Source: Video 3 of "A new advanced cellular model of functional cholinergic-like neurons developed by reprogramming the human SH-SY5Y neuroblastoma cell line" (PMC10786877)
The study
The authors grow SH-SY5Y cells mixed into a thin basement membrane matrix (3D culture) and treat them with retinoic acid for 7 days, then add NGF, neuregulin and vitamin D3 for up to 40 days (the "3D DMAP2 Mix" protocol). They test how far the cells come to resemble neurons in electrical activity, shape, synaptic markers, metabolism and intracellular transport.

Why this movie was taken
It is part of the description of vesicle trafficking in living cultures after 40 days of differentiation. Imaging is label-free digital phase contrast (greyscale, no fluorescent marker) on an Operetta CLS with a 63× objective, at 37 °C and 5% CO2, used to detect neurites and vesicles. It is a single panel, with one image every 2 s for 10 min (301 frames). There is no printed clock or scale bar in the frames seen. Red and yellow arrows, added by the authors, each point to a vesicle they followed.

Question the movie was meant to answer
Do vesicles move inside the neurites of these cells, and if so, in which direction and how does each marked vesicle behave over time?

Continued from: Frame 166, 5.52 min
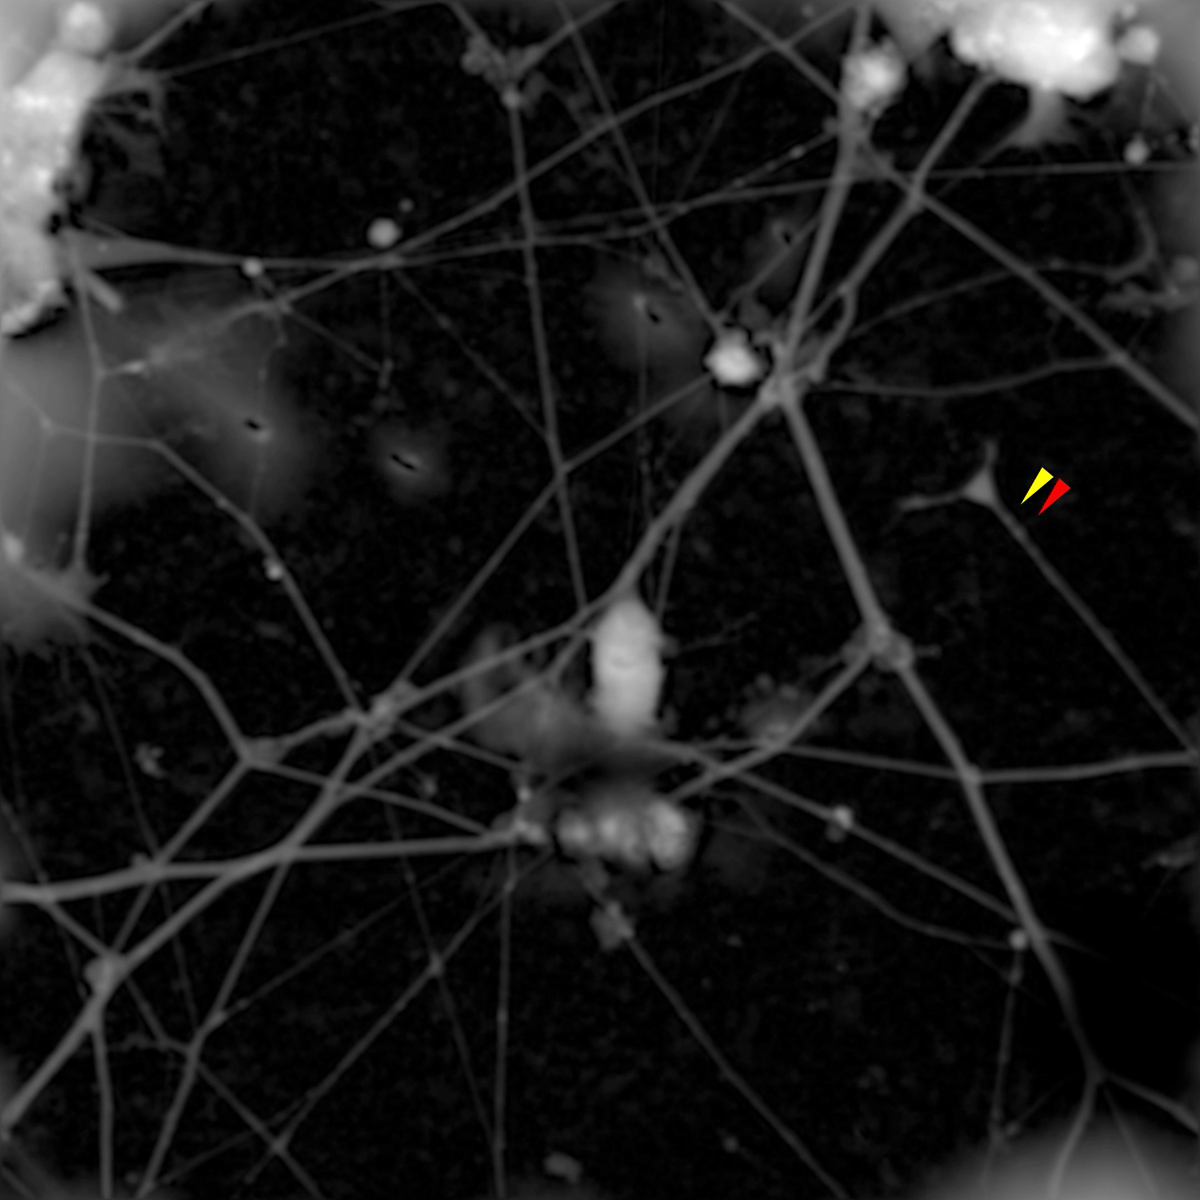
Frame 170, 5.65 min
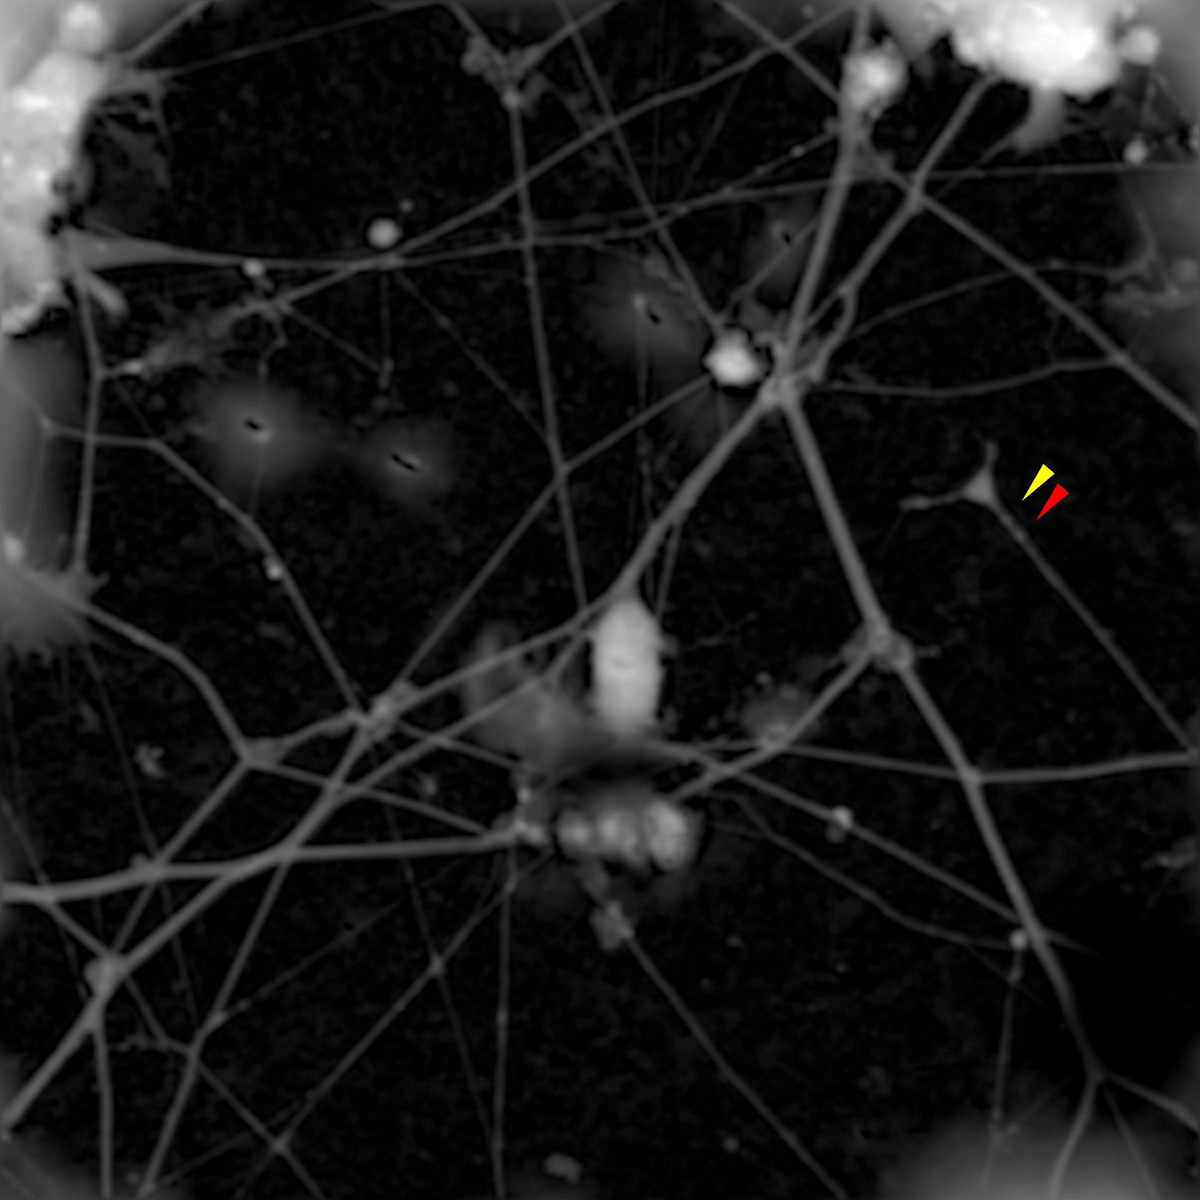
The two marked cargoes continue to part, still slowly: the red-arrowed vesicle edges a little farther down the shaft, away from the triangular ending, while the yellow-arrowed one stays near the ending, at most slipping slightly back toward it. That backward shift is too small to count as a reversal by itself. Divergence within one neurite does argue against the whole shaft sliding or stretching evenly. More likely each cargo has its own balance of dynein, kinesin and tethering, with the first making short steps away from the ending and the second paused.

The ending itself remains anchored, with its arms nearly unchanged. Beside the left clump, the haze clears while the neurites hold still, supporting the background explanation. It unmasks a thin, fringed sheet along a neurite, probably a lamellipodium-like expansion; its appearance here isn't evidence of new growth.

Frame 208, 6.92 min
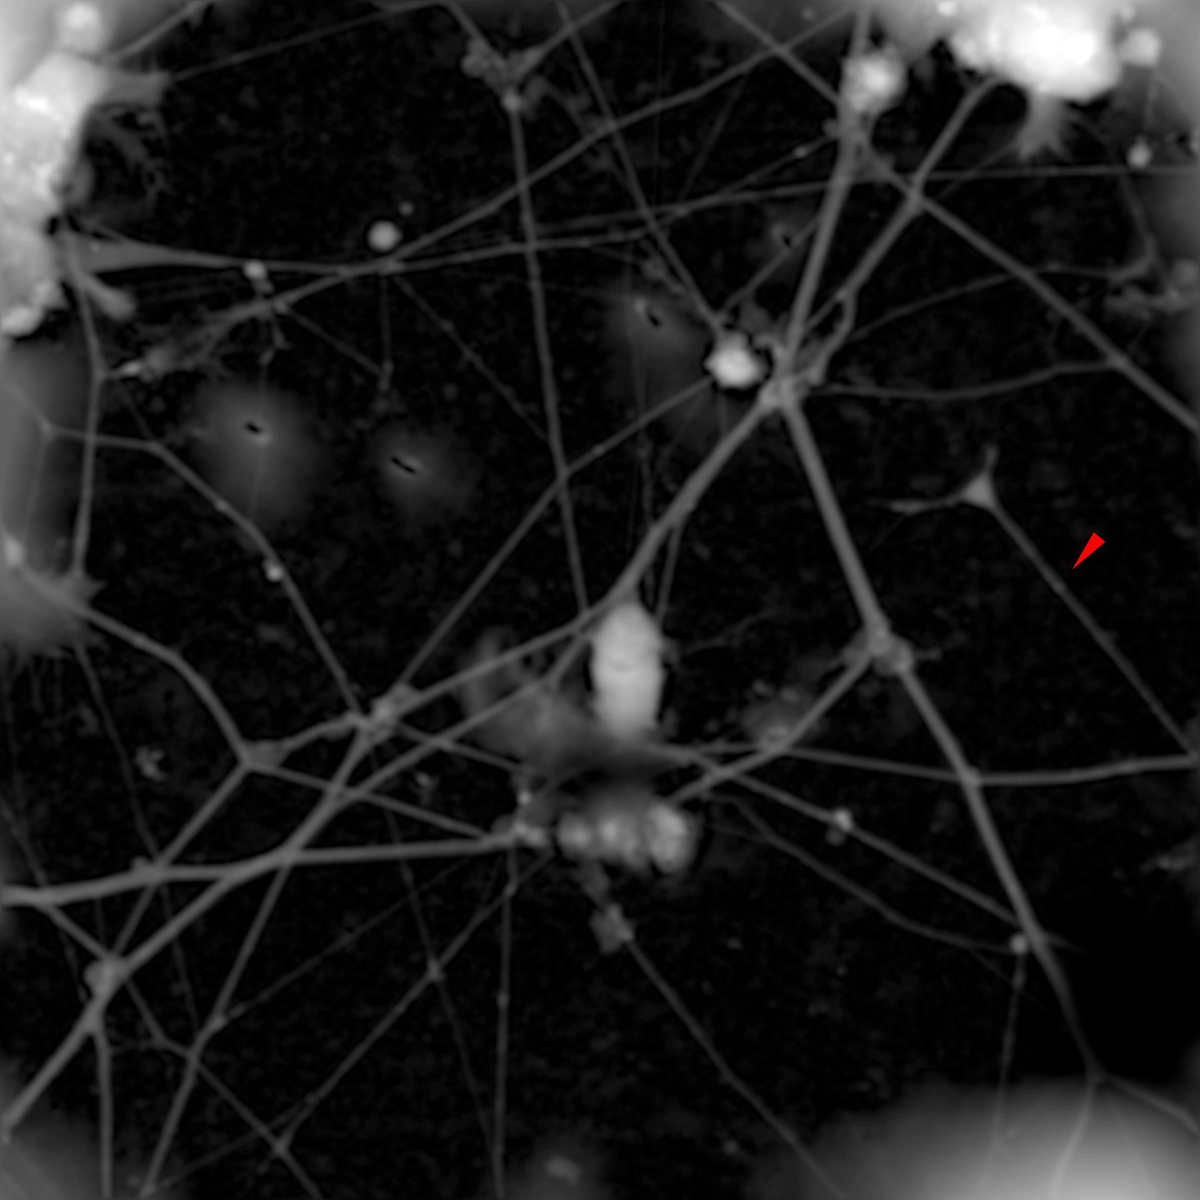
The two cargoes that left the triangular ending together now take opposite directions. From about 5.7 min the yellow-arrowed vesicle reverses: it runs back to the ending within several seconds and merges with it by about 5.9 min. Having moved out, paused and returned, it must be able to travel both ways on one shaft, probably because it carries opposing motors whose balance shifts. The authors describe this return as being toward the soma, but the field doesn't show the soma.

The red-arrowed vesicle keeps creeping away from the ending for about a minute. Then, between about 6.7 and 6.9 min, it covers roughly twice that minute's distance, a third of a cell-body length in about 8 s. Diffusion or sliding of the shaft would hardly give so sudden a one-way advance; probably it escaped a tether or obstacle, or opposing motors let go.

Cargo on the thin neurite below the central clump also reverses, moving back toward the tract. Meanwhile the ending's lateral arm bends, then straightens and carries fine filaments at its tip, while its body stays anchored. Below the upper-right clump, the lobe broadens into a fan with several points.

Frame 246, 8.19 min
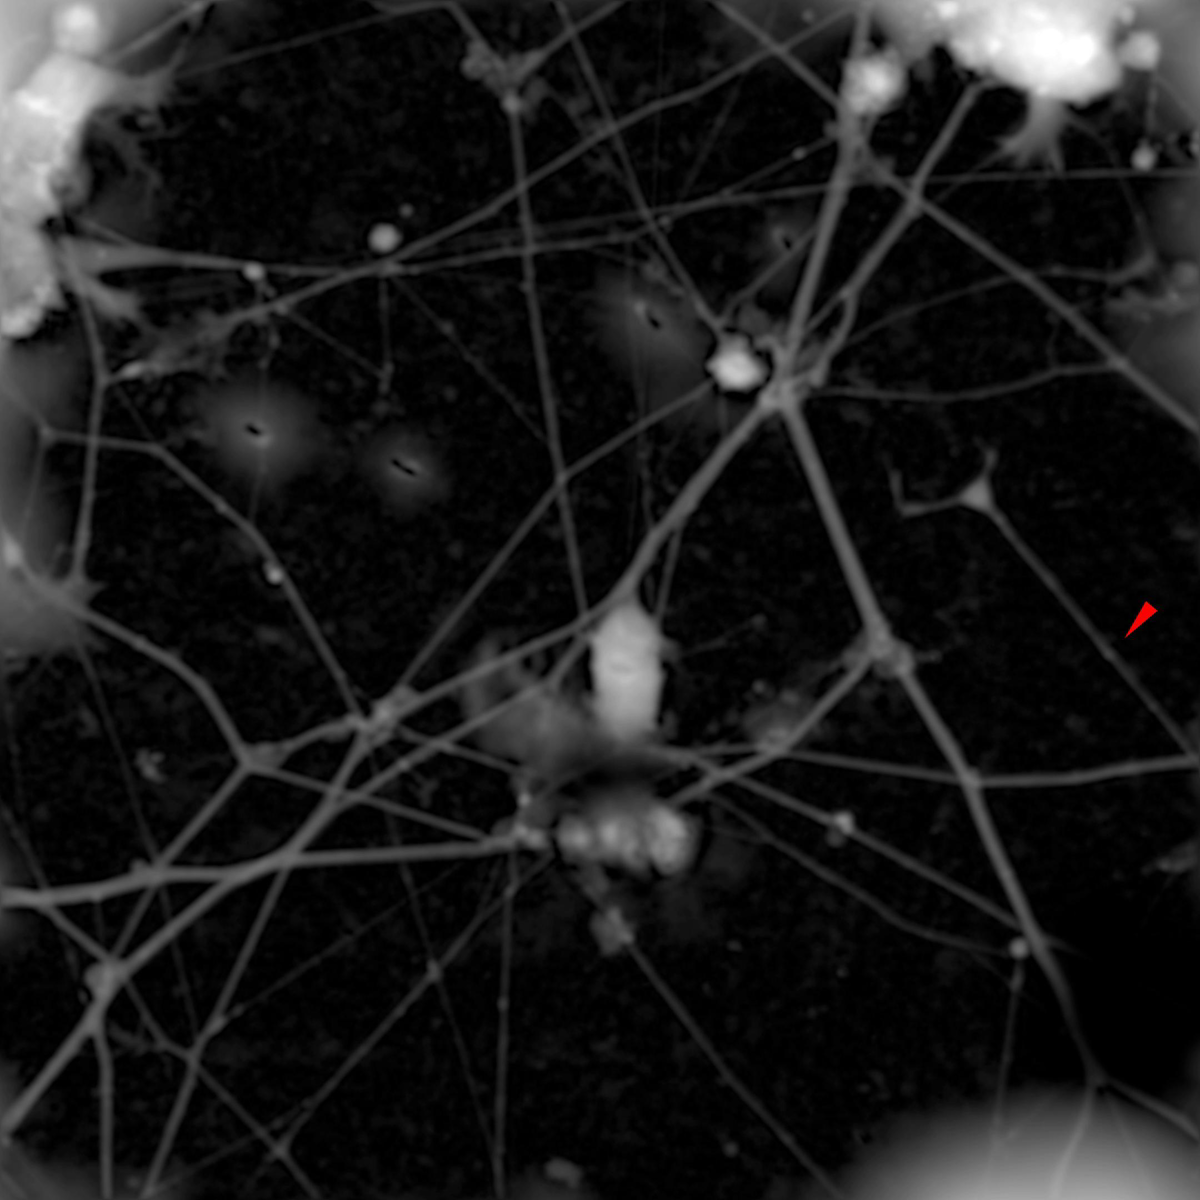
The red-arrowed vesicle settles into sustained but uneven transport, moving down the shaft and away from the triangular ending throughout this interval. It advances moderately until about 7.4 min, almost stalls until about 7.6 min, then runs on steadily without visibly reversing. Persistence in one direction with changing speed fits motor-driven transport intermittently slowed by obstacles, tethers or opposing motors. The previous fast run was therefore one burst within a longer journey.

A second cargo leaves the ending at about 7.8 min: a small bead emerges at the base of the shaft and moves slowly down it behind the first. It could be the returned yellow-arrowed vesicle setting out again or a new one. Release of cargo into the shaft is thus repeated.

The ending gives up no ground. From about 7.3 min a thin upright filament grows from its lateral arm almost at right angles, fades, and from about 8.0 min is replaced by a thicker upright limb as the arm turns. This is probably actin-based protrusion probing a new direction. Below the central clump, the wandering cargo turns around and heads away from the tract again.

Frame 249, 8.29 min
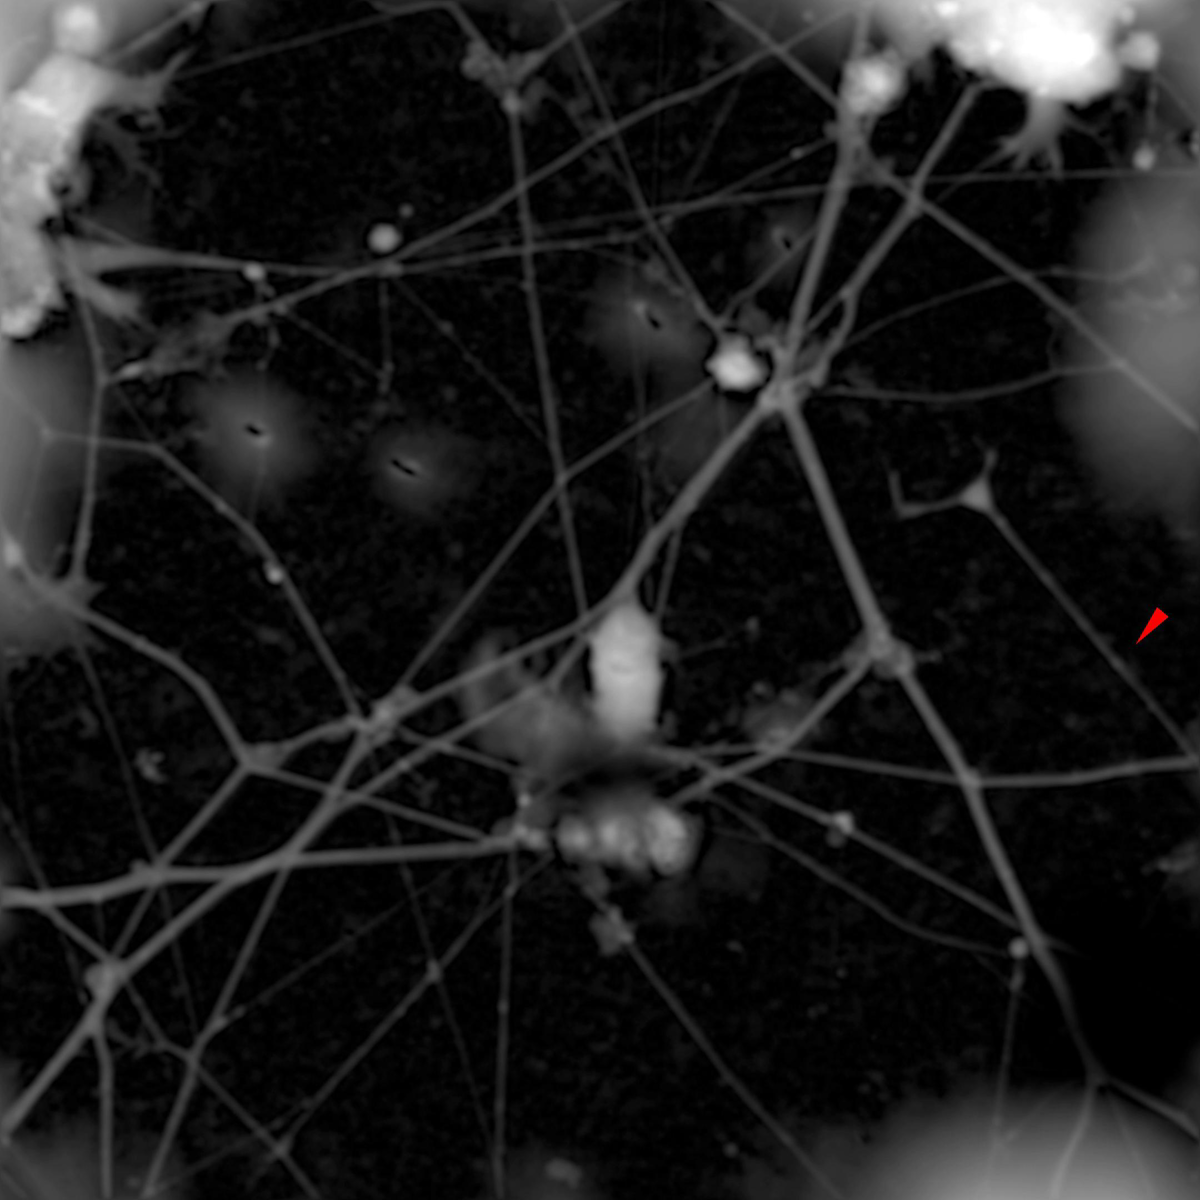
The red-arrowed vesicle speeds up, moving farther down the shaft and away from the triangular ending in successively larger steps over these 6 s. It advances only slightly at first and makes more than half of its gain in the last 2 s, with no visible reversal. So the changes of speed seen over the past minutes also occur within seconds. Probably it is coming free of a tether, an obstacle or opposing motors.

Nearer the ending, the second small cargo also edges down the shaft, more slowly. Fixed swellings between the two keep their places, so neither shift comes from the shaft itself.

The ending stays anchored, and its lateral arm keeps the upright limb it recently sent out, with no clear further growth or retraction. The steps therefore aren't explained by the neurite being pulled or shortened. Neighbouring neurites also hold their places; the glow appearing over those at the right margin is probably out-of-focus background, not a swelling cell.

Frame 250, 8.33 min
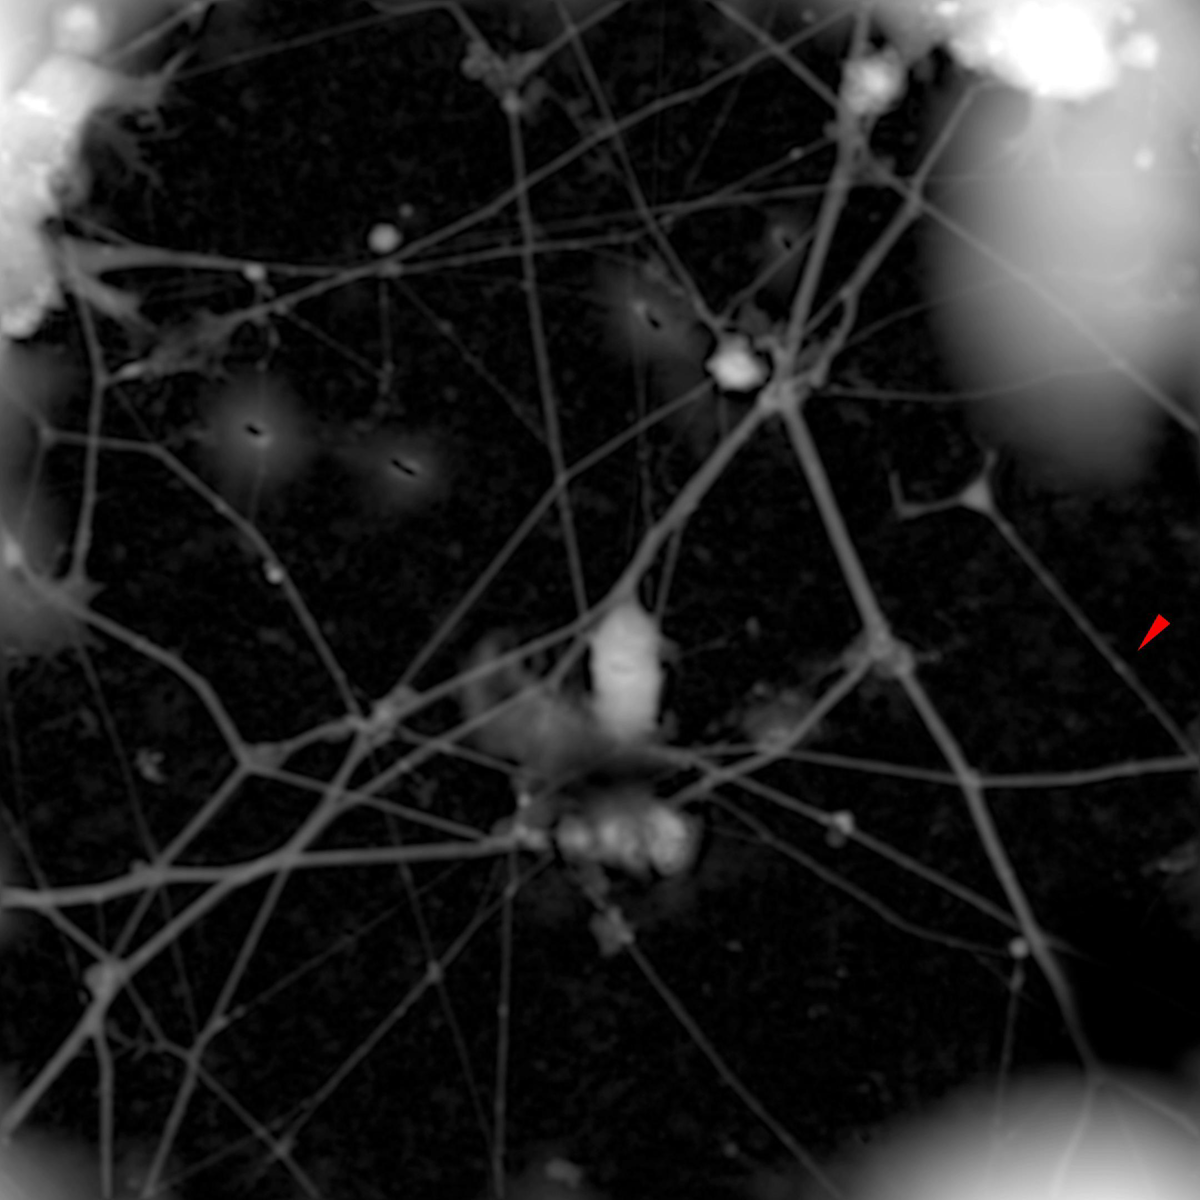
Both cargoes in the shaft advance in this single 2 s interval, away from the triangular ending. The red-arrowed vesicle continues its run with a modest step. The second bead, near the ending, makes a larger one, its clearest step so far. The swelling between them stays put, so the cargoes move relative to a still shaft and their motors are engaged. Two cargoes stepping at once may be coincidence, or a local change in the shaft may have eased both.

The ending's body, its lateral arm and the upright limb on that arm keep their shape and place, so the neurite is neither retracting nor dragging the vesicles along.

The neurites near the upper-right clump also hold their courses. A broad glow spreads over them within one frame, too fast for cell swelling or growth, and they can still be traced faintly through it. It is probably out-of-focus background, so the clump's spiky fringe is masked, not withdrawn.

